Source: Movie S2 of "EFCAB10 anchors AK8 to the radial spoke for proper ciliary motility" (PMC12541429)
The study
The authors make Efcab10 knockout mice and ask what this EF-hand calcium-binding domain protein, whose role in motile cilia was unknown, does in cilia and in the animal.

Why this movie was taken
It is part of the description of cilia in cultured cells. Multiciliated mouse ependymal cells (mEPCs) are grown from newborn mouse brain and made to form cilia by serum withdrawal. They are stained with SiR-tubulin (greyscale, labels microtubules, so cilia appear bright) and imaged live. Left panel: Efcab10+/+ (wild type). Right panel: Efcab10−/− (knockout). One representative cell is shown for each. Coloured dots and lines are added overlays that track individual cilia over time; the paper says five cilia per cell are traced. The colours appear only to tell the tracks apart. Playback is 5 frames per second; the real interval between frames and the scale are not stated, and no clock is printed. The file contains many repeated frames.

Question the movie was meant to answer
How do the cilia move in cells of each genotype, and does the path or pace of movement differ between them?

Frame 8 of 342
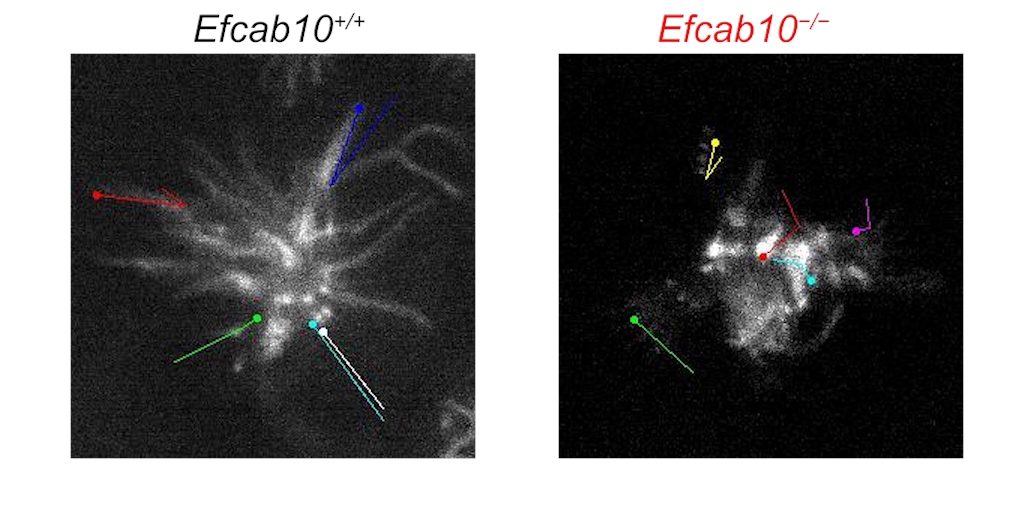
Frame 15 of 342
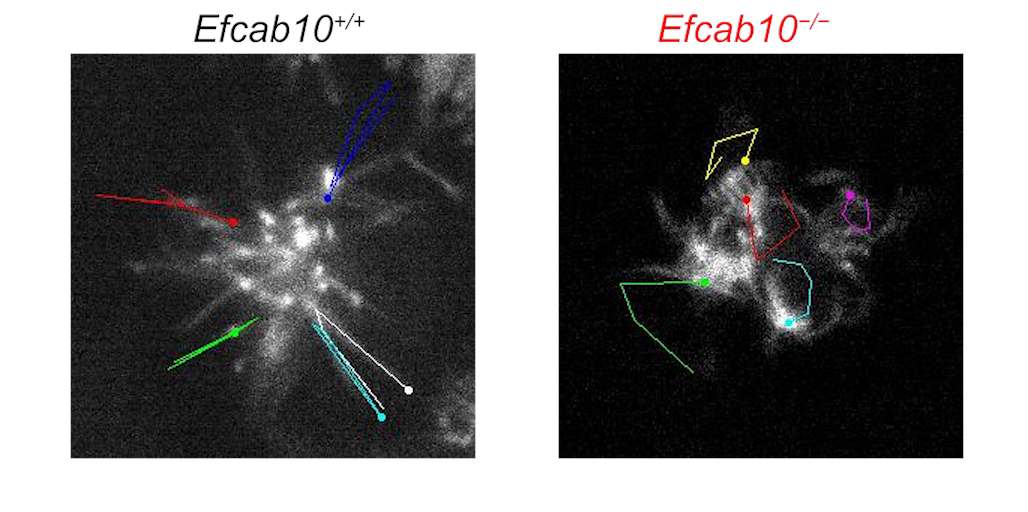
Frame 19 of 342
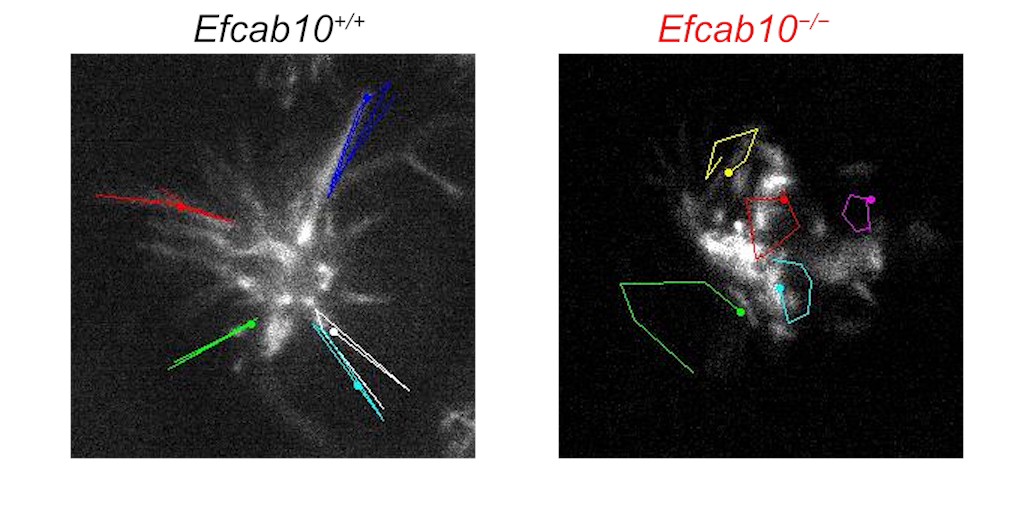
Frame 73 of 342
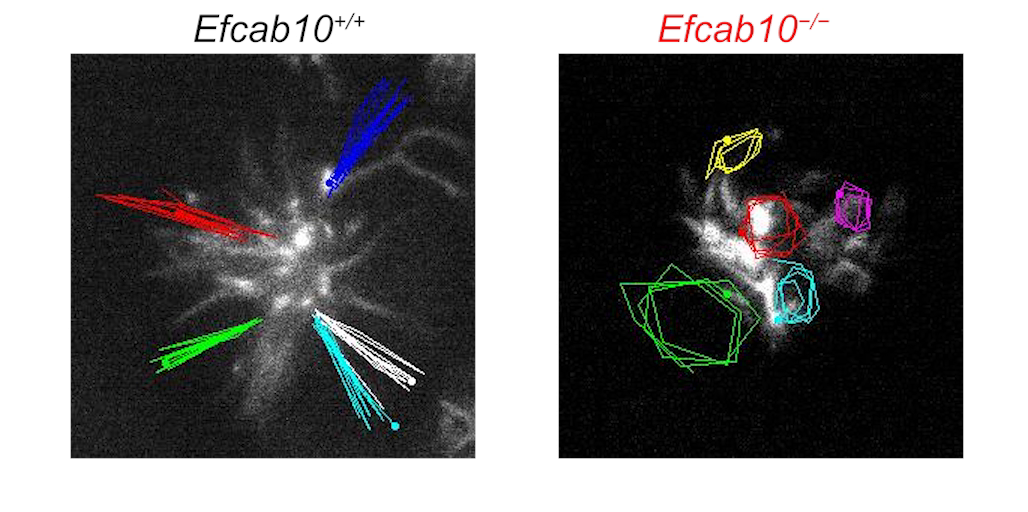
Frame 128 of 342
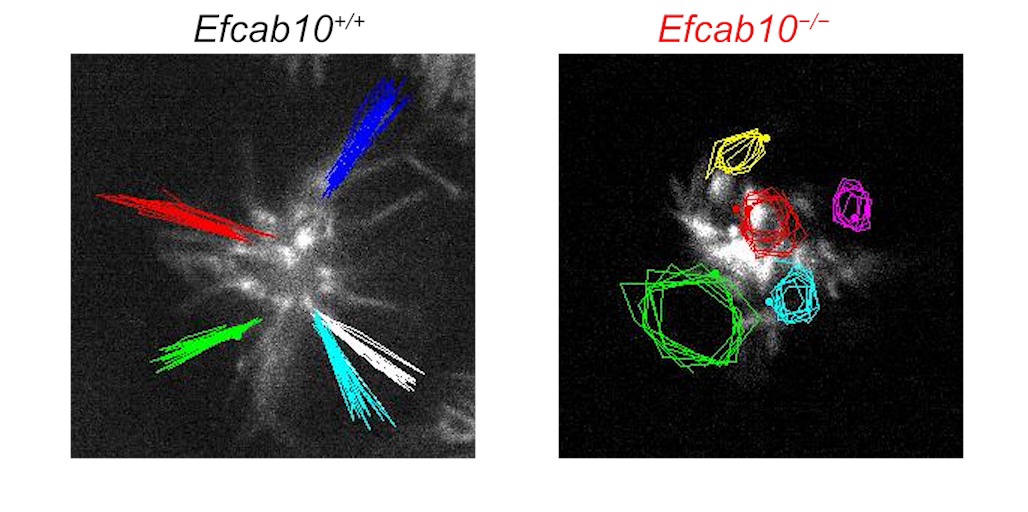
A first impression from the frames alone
All five knockout cilia circle in the same sense, exposing a shared handedness. Seen: all five loops run clockwise as displayed from early on, and no reversal was noticed. Established: doublets and dynein arms are arranged with a fixed handedness around the axoneme. Inference: the shared sense reflects an intrinsic order of dynein activation around the doublet ring that planar control normally hides. Fluid coupling could also align the sense between neighbours. Sparse sampling (five to six distinct images per loop) could invert the apparent direction but would invert all five together, so the uniformity is safer than the sign.

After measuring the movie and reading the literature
Mutant brain cilia all circle one way
In the one Efcab10-knockout cell shown, all five traced paths run clockwise on screen without reversing (image brightness backs this clearly for two), which fits clockwise rotation already reported in mouse brain cilia lacking another radial-spoke protein, Rsph4a.

Normal ependymal cilia sweep back and forth in a plane. Without EFCAB10 many circle instead. The first reader saw that all five traced cilia in the knockout cell turn the same way and proposed a built-in handedness of the axoneme.

What could not be tested comes first. Separating handedness of each cilium from fluid coupling needs isolated cilia or many cells. The paper supplies one Efcab10-/- cell and one Ak8-/- cell. The viewing side is also not stated in what I read, so on-screen clockwise may be mirrored.

The observation itself holds in the authors' tracks: 5 of 5 cilia, 95 to 98 of 99 steps each clockwise, 15 to 18 turns, no sustained reversal. Chirality is 0.74 to 0.97 in the first 25 images, against -0.04 to 0.04 for four wild-type tracks. In Movie S3, both open loops of the Ak8 knockout are also clockwise, while its three other paths are near-straight. Sparse sampling is an unlikely cause: the clock in Fig. 2D gives roughly 13.5 ms per image, so the opposite sense would need about 60 Hz.

The raw brightness is less generous. Red and cyan follow real signal and clearly beat a time-reversed path. Green follows signal, but a reversed path scores higher. Yellow and magenta are not supported, and neither Ak8 loop is firmly confirmed. The test also missed all four Efcab10+/+ tracks while finding all five Ak8+/+ tracks, so its failures carry little weight. A separate phase-winding test was uninformative.

On cause I cannot tell. Intrinsic chirality is favoured because Rsph4a knockout mice already show clockwise rotation in trachea and, mixed with planar beating, in ependyma. The same paper reports anticlockwise rotation in oviduct, so doublet order alone cannot decide the visible sense. Coupling stays open: most of the five share a frequency and some pairs are partly phase locked. Dynein order was never measured.

The source paper reports rotation, its frequency and prevalence, and shows these loops in Figs. 2D and 4F, but I found no statement of direction in text or SI. Other rotatory ependymal mutants, Wdr47 and Jhy, are described without a sense in the passages read.

Verdict: a real but small observation in two cells, a new case of a known kind. What is new is the per-cilium count of a shared sense for these two genes. Mixed senses among isolated cilia would favour coupling; one constant sense would favour the axoneme.

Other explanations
1) Fluid coupling sets a common sense in one cell, about 25% as main cause. For: four of five peak at 0.186-0.194 cycles/image, magenta at 0.169; some phase locking, up to 0.65. Against: locking falls to 0.07 for other pairs; published clockwise bias. Not separable here.
2) Tracking artefact or selection of clear circling tracks, about 15% as the reason for full uniformity. For: greyscale gives independent directional support for only 2 of 5, and the reversed path scores higher for green and magenta. Against: red and cyan follow the signal at p<0.001 and beat the reversed path by more than two to one.
3) Temporal aliasing, about 3%: needs about 60 Hz.
4) Mirrored view: would flip the name of the sense, not the uniformity. Optical orientation was not found in the passages read, so on-screen clockwise cannot be equated with the published clockwise.

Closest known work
Nearest, PMC7147805 (opened in passages): Rsph4a-/- mouse ependymal cilia show clockwise rotation mixed with planar/wavy motion (60 cells), trachea clockwise, oviduct anticlockwise in 27% of 52 cells. Same: radial-spoke loss, mouse ependymal cilia, one named sense. Differs: spoke head in tissue, not EFCAB10/AK8 in culture. Left as new: a per-cilium count of one shared on-screen sense in one Efcab10-/- cell (5 of 5) and one Ak8-/- cell (2 of 2 open loops).
PMC8490363 (opened) and PMC12979858 (opened): Wdr47-/- and Jhy-/- cultured ependymal cilia are rotatory; no sense in the passages returned.
PMC7817014 (opened): cites rotation of Rsph4a-/- trachea cilia; no sense found.
PMC4049301 (opened): circular beat in RSPH1 patients; no sense found.
PMC3555848 (abstract only): node and Kupffer's vesicle cilia rotate clockwise.
Shinohara et al. 2015 is known only through PMC7147805; not opened.

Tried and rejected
Greyscale phase winding: uninformative, no winding at clear loops and spurious winding in wild type. First dot-following run returned nothing; second gave red and cyan support, green ambiguous, magenta against; the rerun with permutation and wild-type controls is the one reported. Wild-type chirality over 100 images was suspect because of weak dot detection, so it was repeated on the first 25 images with the same outcome. A global bundle rotation drawn five times was rejected by phase locking of only 0.07-0.65. Aliasing rejected from the clock in Fig. 2D.

